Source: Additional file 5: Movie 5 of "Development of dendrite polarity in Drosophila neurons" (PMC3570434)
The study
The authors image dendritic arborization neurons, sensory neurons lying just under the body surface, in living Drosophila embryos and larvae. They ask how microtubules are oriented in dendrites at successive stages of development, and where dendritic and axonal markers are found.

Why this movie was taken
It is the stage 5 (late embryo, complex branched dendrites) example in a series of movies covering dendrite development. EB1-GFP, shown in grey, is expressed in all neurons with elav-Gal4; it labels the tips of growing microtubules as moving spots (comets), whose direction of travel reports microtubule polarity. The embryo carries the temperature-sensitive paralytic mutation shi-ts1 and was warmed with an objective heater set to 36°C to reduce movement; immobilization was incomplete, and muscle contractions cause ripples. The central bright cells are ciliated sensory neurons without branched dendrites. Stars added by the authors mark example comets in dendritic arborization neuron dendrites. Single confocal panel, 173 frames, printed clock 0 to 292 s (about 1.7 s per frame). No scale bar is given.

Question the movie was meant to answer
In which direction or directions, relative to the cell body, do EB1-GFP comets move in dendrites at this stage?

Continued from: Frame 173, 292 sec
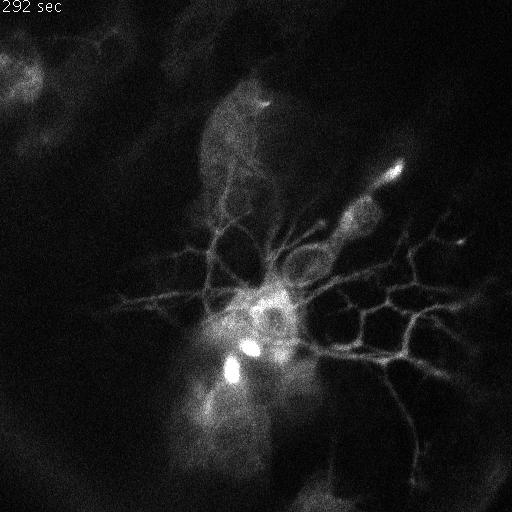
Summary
Da neurons keep growing microtubules inside dendrites that are already branched. EB1-GFP binds growing plus ends, so a comet's travel relative to its soma reports microtubule orientation, which motors read to sort cargo. Marked and unmarked comets recur until about 270 s. In the thick dendrite and its side branch, three run outward (about 17–63, 148–185 and 194–229 s). In one distal branch, three run toward the polygons (20–42, 149–165 and 183–219 s). In the long descending dendrite, at least four run toward the cluster between 0 and 151 s, and further ones do so in the upper trunk and the arbor opposite. Outward comets also appear in peripheral branches (29–59 and 173–214 s).

Muscle twitches interrupt this, because the shi-ts1 block was incomplete. Contractions repeatedly shifted the cluster in depth (42–61, 69–74, 85–112, 173–183 and 253–273 s). At 132 s one also narrowed the polygons and swung the ciliated dendrite, with most recovery by 134 s. Some comets were followed on both sides of a twitch, so polymerization continued. Branches that vanished generally returned, and the main junctions at 292 s match those at 0 s, so I saw no convincing branch growth or retraction. Polymerization therefore probably renews microtubules within a stable arbor over five minutes. Focus shifts suggest that the polygons lie shallower than the main soma, probably closer to the epidermis.

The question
Comets move both ways, so the arbor holds both plus-end-out and minus-end-out microtubules. Inward comets are the more numerous of those I could follow, roughly two to one, but focus losses and uneven visibility make that an impression rather than a proportion. Successive comets in one branch usually keep one direction, so orientation may be more uniform locally than across the arbor. This is short of larval class IV neurons, where comets in main dendrites are all inward (PMC13739272), and fits class I neurons, where outward comets fall to about 40% during outgrowth and 20% during early branching (PMC8496546).

The firmest inward evidence is in the descending dendrite and upper trunk, and the firmest outward evidence in peripheral branches, because these have free or forked ends. Inside the closed polygons, direction depends on which branch is the parent. The two marked inward comets share one branch, and the views at 256–260 s favour an inward reading for both. The thin neurite crossing the main soma leaves the polygon stem's cell of origin unresolved, so the inward and outward comets may belong to different neurons.

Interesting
1. Dendrites form apparently closed polygons whose junctions deform together at 132 s and persist to 292 s. They may be adhesive contacts, overlapping arbors or, less likely, fusions. I am confident of the persistence but not the cause. Single-neuron labelling or electron microscopy would distinguish them; cytoplasmic photoactivation would test fusion.

2. The arbor bends sharply and largely recovers within about two seconds. Attachment to epidermis or matrix, or neurite elasticity, could explain this. I am confident of the recovery but unsure of the mechanism. Cutting branches by laser or disrupting integrins or spectrin, with fast volume imaging, would test it.

3. EB1-GFP stays intensely concentrated in probable ciliated dendrite tips, without comets I could resolve there. It could reflect dense dynamic plus ends, stable binding or trapped protein. I am confident of the enrichment but not its nature. Photobleaching recovery, a tubulin marker and endogenous EB1 tagging would discriminate, the last also checking for overexpression.

